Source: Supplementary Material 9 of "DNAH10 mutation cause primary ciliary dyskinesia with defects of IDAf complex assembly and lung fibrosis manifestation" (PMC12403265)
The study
The authors examine DNAH10, an inner dynein arm heavy chain of motile cilia, in two people diagnosed with primary ciliary dyskinesia who carry bi-allelic DNAH10 variants, and in Dnah10 knockout mice. Ciliary beating is recorded by high-speed video microscopy.

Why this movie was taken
It belongs to the recordings of ciliary beating, cited in the text as Supplementary Movies 1 and 2 both for nasal mucosa of a girl aged 1 year 3 months (variants p.E3088G and p.K2128*) compared with a normal individual, and for Dnah10 knockout compared with wild-type mice. Which sample this file shows is not stated: it may be human or mouse, mutant or control; airway organoids were also filmed. It is a single grey-scale transmitted-light view, with no fluorescent marker and no printed label, clock or scale bar. The mouse recordings were made at about 200 frames per second; the rate for this file is not given, and about half of its 493 frames are repeats.

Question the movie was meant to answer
Do cilia on this tissue beat, where, and how fast and in what pattern?

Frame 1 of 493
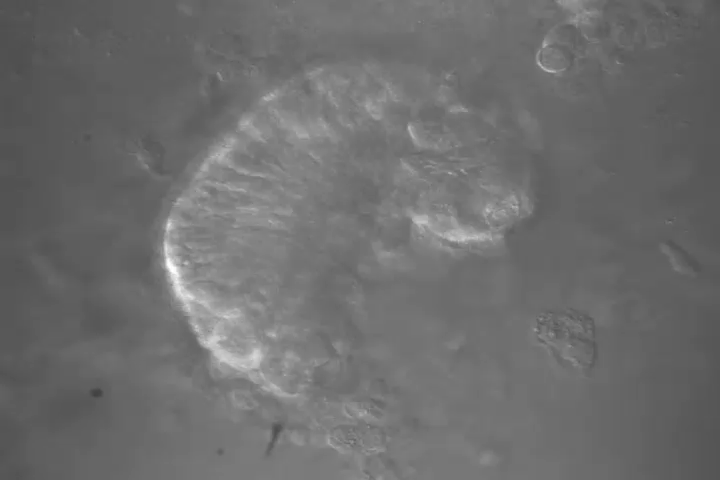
This is a scrap of epithelium, probably airway lining, that has curled into a C with its apical face outward. Tall columnar cells stand side by side like spokes, their long lateral borders running from the outer rim toward the basal interior. The bright convex rim is where their apical membranes and, in ciliated cells, rows of basal bodies would lie, and the thin, hazy fringe just outside it is probably the ciliary layer, though single cilia are not resolved. Rounded and granular cells lie free nearby, probably shed when the tissue was sampled.

In motile cilia generally, dynein arms use ATP to slide neighbouring microtubule doublets, and the axoneme turns that sliding into bending. Outer arms mainly set beat frequency and power, while inner arms, where DNAH10 is a heavy chain, shape the bend. Coordinated strokes across many cells then move mucus. Losing DNAH10 could therefore leave cilia still, or moving with a stiff or shallow stroke; the film asks which pattern this tissue shows.

For now the sheet is intact enough to keep its columnar, polarised order along the outer rim. One frame cannot show beating: a blurred fringe could be moving cilia, or still cilia out of focus, and the sample's genotype is not stated.

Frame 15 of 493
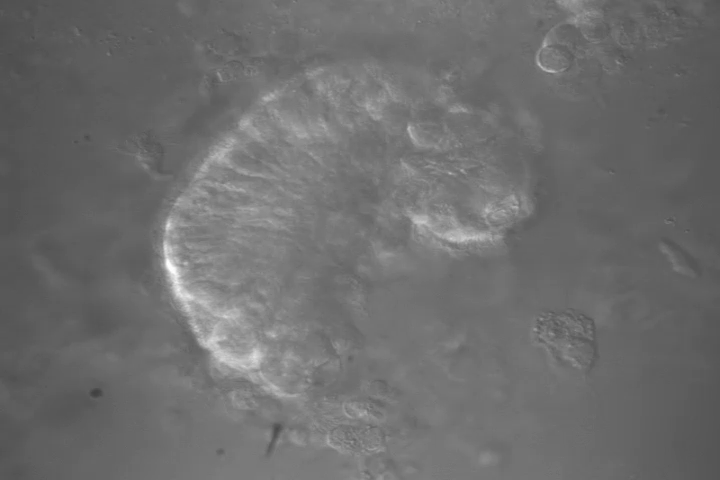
The epithelium holds still over this short stretch, and its cilia show no stroke I can follow. The columnar cells keep their places, the apical rim keeps its curve, and the hazy fringe outside it neither sweeps nor ripples. The finer grain now seen in the cells comes with sharper detail across the whole field, so it reflects image encoding rather than a change in the cells.

This does not yet mean the cilia are immotile. Near 200 images per second the interval would last about 70 ms, or about 35 ms if half the frames are true repeats rather than a still scene left unrefreshed by the encoding. That is at most about one cycle of a healthy airway cilium beating at 10–15 Hz. A shallow stroke could also be lost in the unresolved fringe. The shed cells nearby do not drift either, but they may be stuck down, and the time is too short to judge fluid flow.

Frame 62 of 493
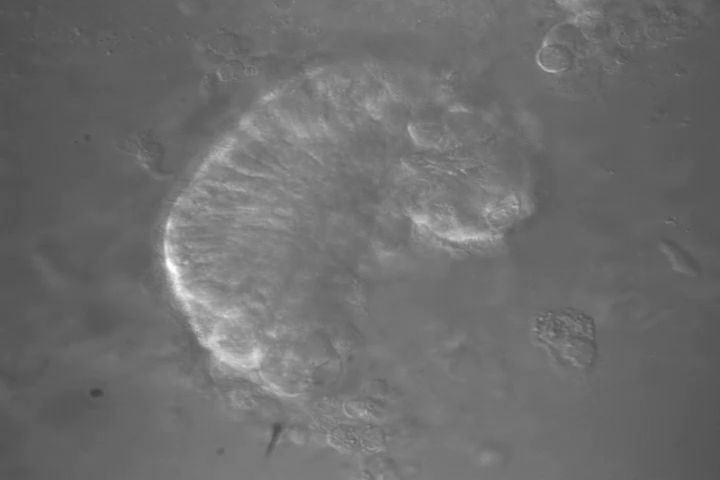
The epithelium still shows no ciliary stroke I can follow, and this longer stretch makes that absence more informative. The outer fringe keeps the same thickness and outline along the convex rim, with no tilting tuft or travelling wave, while the columnar cells beneath it stay in place. Near 200 images per second the stretch lasts at least 120 ms, and up to about 235 ms if the repeated frames are only held images, enough for one to three cycles at 10–15 Hz. A full stroke sweeps ciliary tips several micrometres, so cilia seen edge-on should have changed the fringe's outline at some phase.

The free cells beside the tissue also hold position, giving no sign of fluid being driven past them, though they may be stuck to the glass. Cilia that are still, or flickering with a very small bend, now look more likely than a full beat. Poor inner-arm function could do this, but so could sampling damage, cilia lost or out of focus, or a faster recording rate, so it does not identify the genotype.

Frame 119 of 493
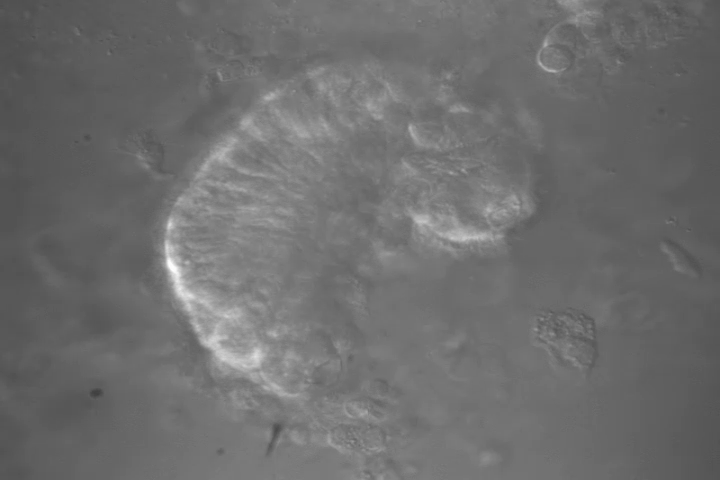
The epithelium still shows no ciliary stroke, and the stillness now covers more phases of any possible beat. Near 200 images per second the record so far spans at least 0.3 s, or three or more cycles at 10–15 Hz, yet the fringe on the convex rim never tilts or thickens. The bright edge at the hooked end of the scrap, perhaps a second apical surface, also keeps its fringe unchanged, with faint streaks standing roughly at right angles to the edge as cilia would. In the last few images the tissue and the free cells jolt together by a tiny fraction of the fringe's width, so this is vibration of the preparation, not ciliary thrust.

A steady full beat at normal frequency should have moved the fringe by now, which favours immotile cilia or a bend too small to resolve here, though a beat slower than about 3 Hz might not have completed a cycle. Inner-arm loss might produce either, because doublet sliding would be poorly converted into bending. But the fringe is not proven to be cilia: microvilli, mucus or an optical halo at the cell edge would also stay still, and the recording rate remains assumed.

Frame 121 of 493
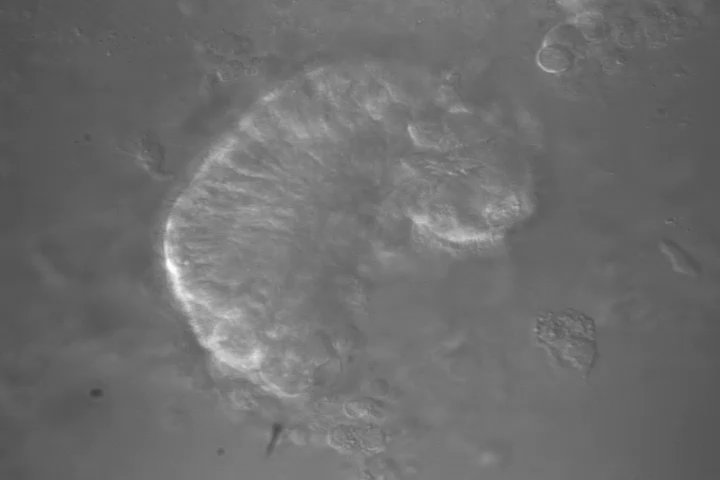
The epithelium shows no stroke over this very short step. Its tissue and free cells shift together by a tiny fraction of the fringe's width, the tail of the same brief vibration, while the apical rim and both fringes keep their outlines relative to the cells beneath. The lateral borders look softer, but the shed cells lose fine grain at the same moment, so this is image encoding rather than cell movement or a blurred ciliary stroke.

The step adds almost nothing about beating. It probably lasts 5–10 ms if the recording ran near 200 per second, or about a tenth of a 10–15 Hz cycle. Immotile cilia, a very small bend, or very rare strokes all remain possible.

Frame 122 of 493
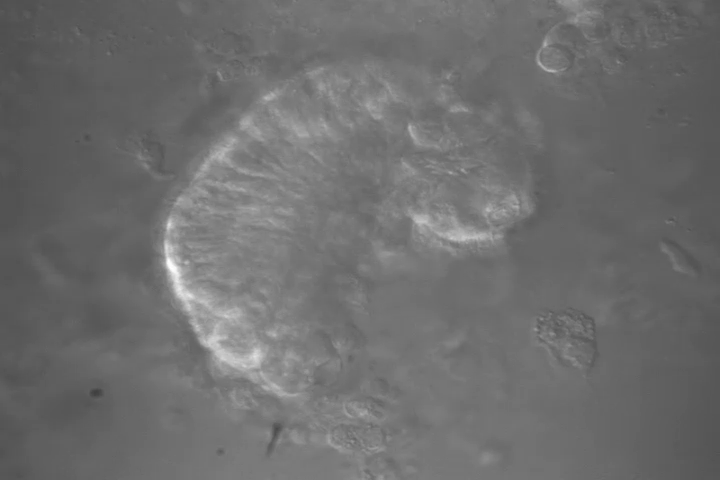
The epithelium shows no ciliary stroke over this single step: the fringe outside the convex apical rim and the fringe at the hooked end keep their outlines relative to the cells beneath. Tissue and free cells shift back together very slightly, which is the end of the brief vibration, and fine grain changes in cells and empty fluid alike as the image encoding renews the picture.

That renewal matters a little, because compression can hold old detail in place and hide a small flicker. The encoding has renewed the whole image about every twelve frames since the start, and each time the fringe has reappeared in the same place beside its cells. A large stroke hidden by held detail is therefore unlikely. This favours cilia that are still or barely bending, if the fringe is ciliary. At an assumed 200 images per second, one step is at most about 5 ms, so it cannot by itself separate immotility from a shallow or rare stroke, or show whether inner-arm function is lost.

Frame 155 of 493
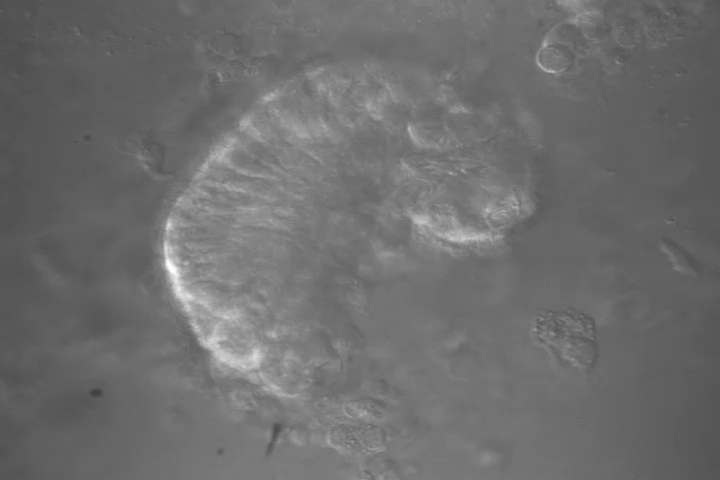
The epithelium still shows no ciliary stroke. The fringe outside the convex rim and the one at the hooked end keep their outlines, and the columnar and free cells hold their places. Fine texture along the apical rim varies slightly, but it neither builds up nor travels, so I do not read it as beating. At the assumed 200 images per second, this interval adds at least 80 ms, roughly one cycle at 10–15 Hz, and brings the total to 0.4 s or more.

No section of visible rim behaves differently from the rest. If the fringe is ciliary, all the visible cells lack a wide stroke, not just one patch. That could come from poor dynein function, but cooling, ATP depletion or damage to the whole scrap would also act on every cell, and compression smooths out small local differences, so the evenness does not point to a cause. A tiny bend or rare stroke remains possible.

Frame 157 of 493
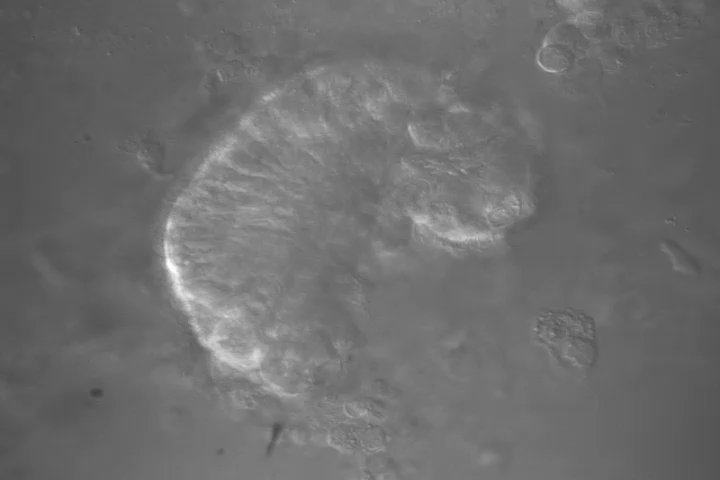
The epithelium did not visibly move over this brief step. The columnar cells keep their lateral borders in register, the bright apical rim keeps its curve, and the fringes along it and at the hooked end stay in place. Grain softens inside the epithelium, in the shed cells and in the empty fluid together, so this is another of the regular renewals of the image encoding, not ciliary flicker or cell contraction.

As at earlier renewals, the fringe does not reappear displaced, so there is still no sign of a large stroke hidden by compression. At an assumed 200 images per second, the step lasts only 5–10 ms, too short to tell immotile cilia from a very shallow or rare beat, and the fringe is still not proven to be cilia.

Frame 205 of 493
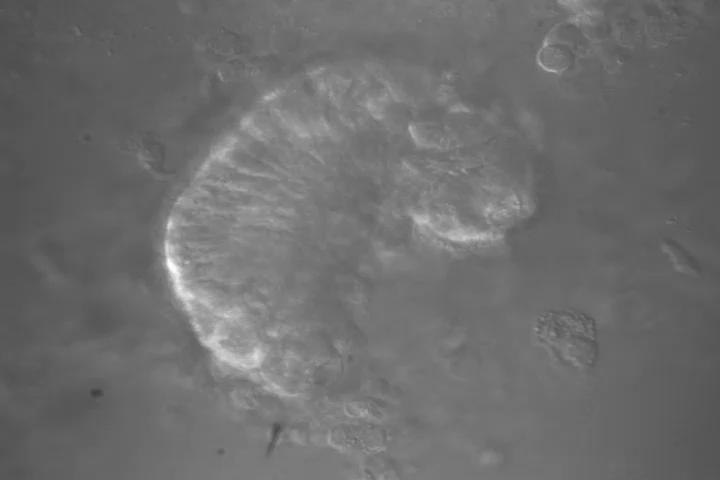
The epithelium still shows no ciliary stroke. The fringe along the convex apical rim and the one at the hooked end keep their outlines, without a sweep or a travelling wave. In the last image the whole field, free cells included, jolts by about a twentieth of the hooked-end fringe's width; everything moves together, so this is vibration of the preparation. The softening of the lateral cell borders also affects the shed cells and is image encoding. At an assumed 200 images per second, this adds at least 120 ms and brings the total to 0.5 s or more, so a steady full beat faster than about 2 Hz should have completed a cycle.

The scrap as a whole gives a second, weaker clue. In other preparations, loose pieces of actively ciliated epithelium often shiver or rotate under their own cilia's thrust, whereas this one moves only with the rest of the field. That fits cilia producing little net force, although the tissue may be pinned by the coverslip. Immotile or barely bending cilia remain likelier than a full stroke, but the cause and genotype stay open.

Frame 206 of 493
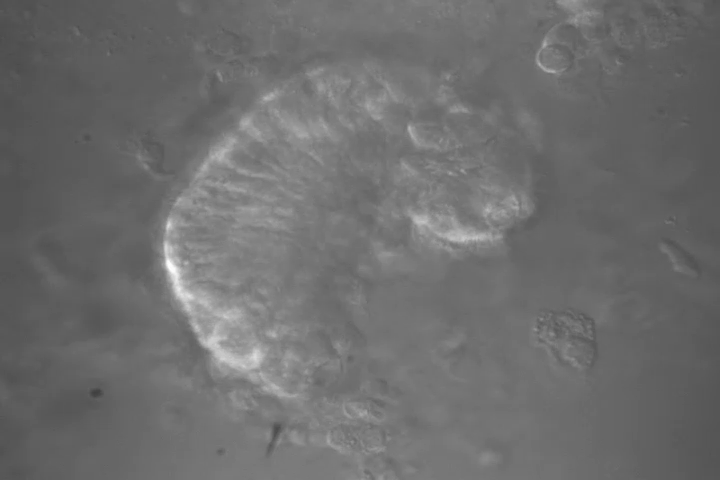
The epithelium shows no stroke in this single step. The whole field, tissue and free cells together, springs back by about a twentieth of the hooked-end fringe's width, undoing the jolt of the image before, while the convex rim and both fringes keep their place relative to the cells beneath. Such a shared, instant return is vibration of the preparation, not cells or cilia pulling. Fine texture sharpens in the tissue and free cells together, which is image encoding.

The regular renewals of the encoding, one every twelve frames, now act as about seventeen snapshots of the fringe. A steady, wide stroke would be unlikely to return to the same phase each time unless it kept step with the renewals, and neighbouring cells beating out of step would probably make the fringe uneven along the rim. Neither is seen, which strengthens the case for still or barely bending cilia, if the fringe is ciliary. A tiny flicker could still be lost in the blur, and nothing here separates inner-arm loss from other causes.

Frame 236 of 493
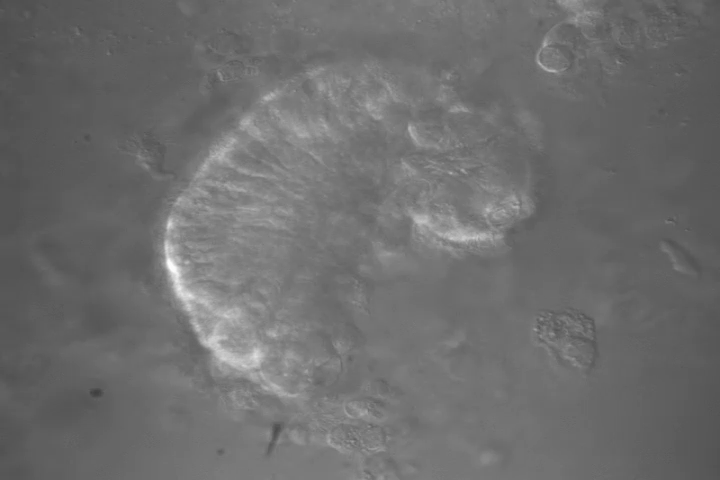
The epithelium still shows no ciliary stroke. Along the convex apical rim the fringe keeps its width and outline at each moment sampled, and the columnar and free cells stay in place. Texture sharpens across the tissue and the free cells alike, which is image encoding. Faint short streaks across the upper convex fringe continue over the empty fluid beyond it and do not stand at right angles to the membrane as cilia would, so they are probably encoding texture too and say nothing about ciliary bending.

At an assumed 200 images per second this adds at least 75 ms, roughly one cycle at 10–15 Hz, for a total near 0.6 s or more. Still or barely bending cilia remain the likelier reading. With slower recording and long exposures a beat could smear into haze, although a wide stroke should still vary the fringe between images. Inner-arm loss remains only one possible cause.

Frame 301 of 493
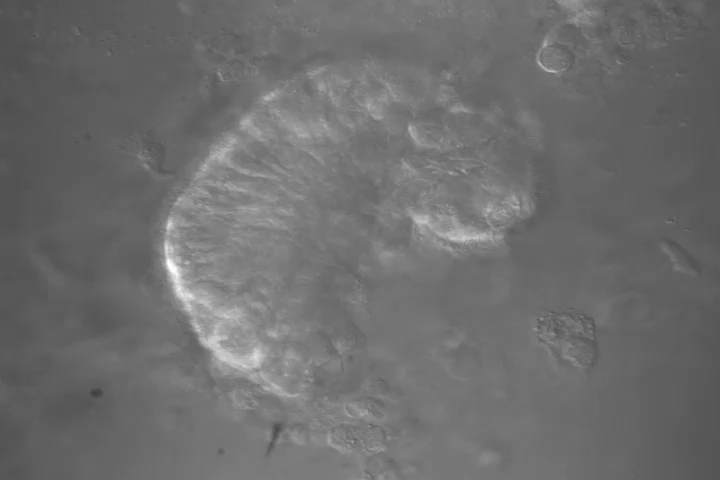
The epithelium still shows no ciliary stroke. The fringe outside the convex apical rim keeps the same width at every moment sampled. A small granule just beneath the rim stays beside the same stretch of apical membrane, so the cell surface is not visibly rocking as it might under strongly beating cilia. At an assumed 200 images per second this adds at least 160 ms, for a total near 0.75 s or more, so a steady wide stroke faster than roughly 1.5 Hz should have completed a cycle.

DNAH10 is the mammalian counterpart of the alpha heavy chain of the two-headed inner arm f (I1) (PMC9932082). In *Chlamydomonas*, losing that arm leaves flagella beating with a reduced amplitude rather than stopping them (PMC11656769), and people with isolated inner-arm defects are reported to have stiff strokes of markedly reduced amplitude (PMC3562218). Inner-arm loss might therefore give a shallow flicker, which this blurred fringe could hide; complete stillness could also come from a broader motor defect, ATP depletion or damage. The film cannot separate these, and the fringe is still not proven ciliary.

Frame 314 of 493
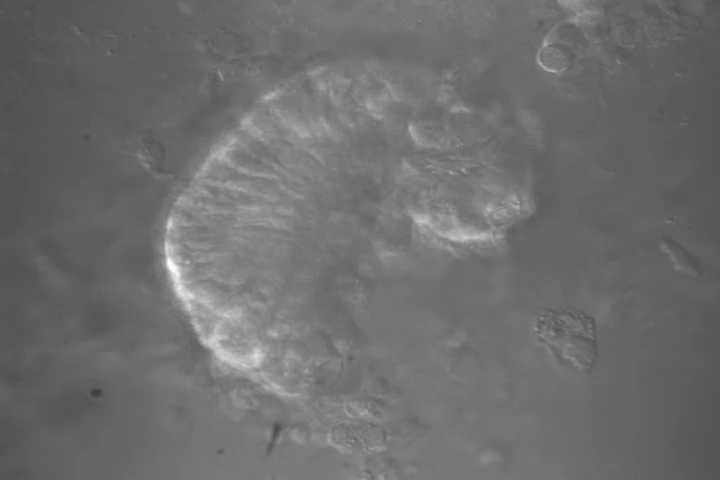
The epithelium shows no ciliary stroke over this short interval. The fringe along the convex apical rim keeps its outline, and the small granule beneath the rim stays beside the same stretch of membrane. In the last image the whole field again jolts very slightly, free cells included, so this is vibration rather than ciliary force. A rounded cell near the lower end of the sheet looks more clearly outlined, but texture changes in the free cells and fluid too, so this is image encoding rather than swelling or rounding. At an assumed 200 images per second, the interval adds 30–65 ms, at most about one cycle at 10–15 Hz, so it barely changes the case for still or barely bending cilia.

The effect of DNAH10 loss may be stronger in mammals than in *Chlamydomonas*: bi-allelic DNAH10 variants are reported in infertile men whose sperm swim poorly and are misshapen (PMC11949491), although airway cilia may not share this.

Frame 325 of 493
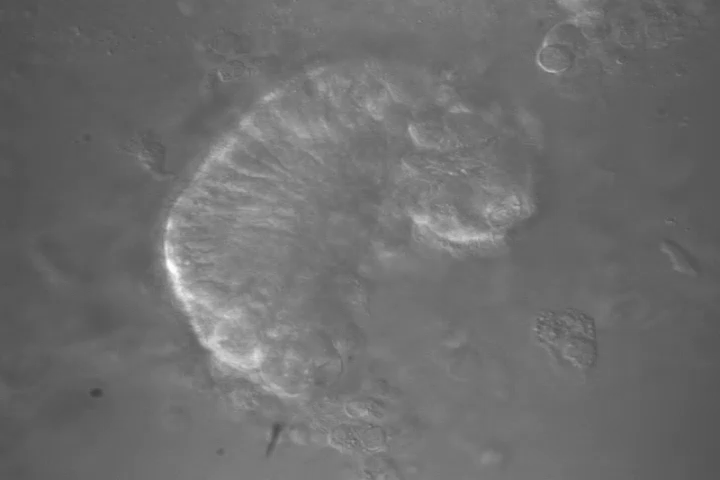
The epithelium shows no ciliary stroke over this short interval. The fringe keeps its position and width along the convex apical rim and at the hooked end, the granule beneath the rim stays beside the same stretch of membrane, and the columnar cells hold their places. Lateral borders and free cells sharpen together in the last image, so this is another of the regular renewals of the image encoding, not a contraction or a flick of cilia.

At an assumed 200 images per second, this adds 30–55 ms, under one cycle at 10–15 Hz, for a total of 0.8 s or more. The refreshed fringe again lies where it was beside its cells, which adds one more snapshot against a wide stroke hidden by compression. If the fringe is ciliary, still or barely bending cilia remain the best reading. A shallow flicker of the kind partial inner-arm loss might leave is still below what this blurred edge can reveal.

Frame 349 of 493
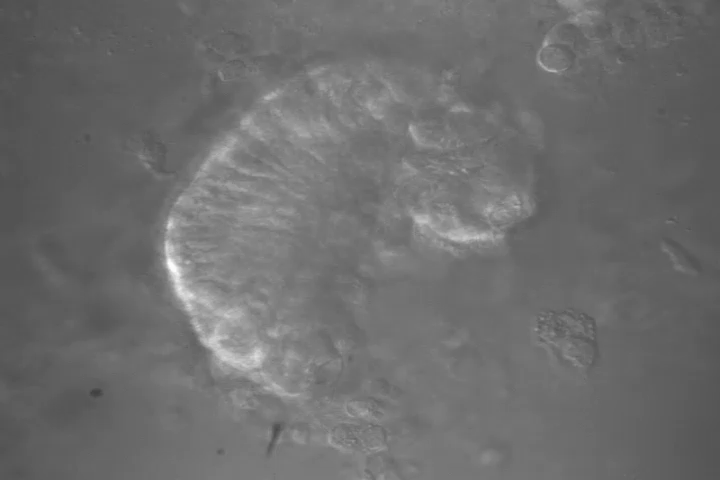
The epithelium again shows no ciliary stroke. The fringe along the convex apical rim and the one at the hooked end keep their outlines, and the granule under the rim stays beside the same stretch of membrane. Softer lateral borders are matched in the shed cells, so they reflect image encoding.

A dark speck beside the thin curved border of a rounded cell, at the lower, inner end of the scrap, has been there since the start and stays in place with almost unchanged darkness. A particle carried by ciliary flow should travel, so this one gives no sign of transport, though it may be stuck down and it lies away from the main apical rim.

At an assumed 200 images per second, this adds at least 60 ms, for a total near 0.9 s or more. Still or barely bending cilia remain the best reading if the fringe is ciliary, with the cause unresolved.

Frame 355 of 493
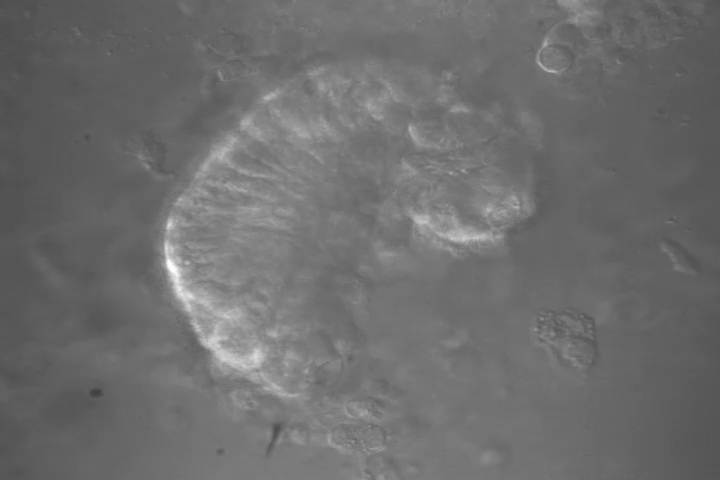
The epithelium did not visibly change over this short step, and its cilia, if they form the outer fringe, show no stroke. The fringe keeps its outline along the convex apical rim, the granule beneath the rim stays beside the same stretch of membrane, and the columnar cells remain in register. The step lasts only 15–30 ms at an assumed 200 per second, less than half of a 10–15 Hz cycle, so it leaves the case for still or barely bending cilia where it was.

The dark speck beside the rounded cell at the lower, inner end of the scrap stays in place and keeps its darkness. It is a fixed detail rather than a particle carried by flow, so it gives no evidence that cilia are moving the fluid there.

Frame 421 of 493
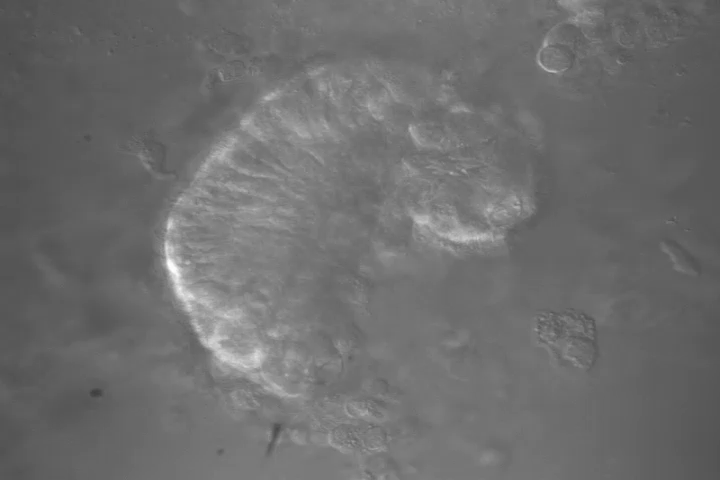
The epithelium still shows no ciliary stroke: the fringe keeps its width along the convex apical rim, and the granule beneath stays beside the same stretch of membrane. At an assumed 200 images per second this adds at least 160 ms, for a total of 1 s or more, so a steady wide stroke faster than about 1 Hz should have completed a cycle.

The free cell beside the upper convex side adds a second view. It tapers to a tail at one end, and fine streaks fan from its broader end, so it is probably a detached columnar ciliated cell with its tuft, although the streaks could be mucus or torn membrane. The fan keeps its shape and place and does not sweep, and the cell neither rocks nor turns against its neighbours. In other preparations, detached ciliated cells with beating tufts often rock or spin. This separate sign favours still or barely bending cilia, but image encoding blurs the finest streaks from time to time, so a small flicker could escape notice, and the cell may be stuck down and damaged by detachment. Inner-arm loss remains only one possible cause.

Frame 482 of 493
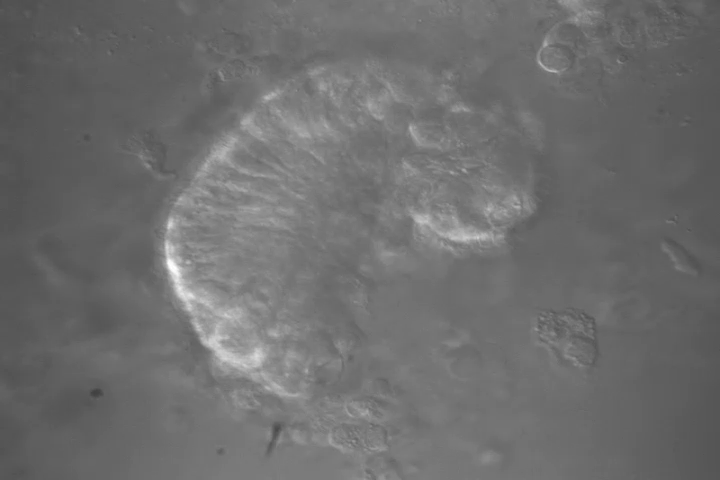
The epithelium still shows no ciliary stroke as the recording nears its end. The fringe along the convex apical rim keeps its outline, the granule beneath stays beside the same membrane, and the probable tuft on the detached cell points the same way. At an assumed 200 images per second this adds at least 150 ms, for a total of at least 1.2 s, or 12 or more cycles at 10–15 Hz.

A faint rounded outline in the fluid inside the curve and the dark speck beside the rounded cell both stay where they have been since early in the recording. Neither is carried along, so the fluid inside the curve gives no sign of ciliary transport, though both may be stuck down.

If the fringe is ciliary, its dyneins are producing no bend large enough to see here. Inner-arm loss could leave a shallow flicker or stillness, but ATP depletion, damage, or failure of other motor parts could look the same, so the genotype stays open.

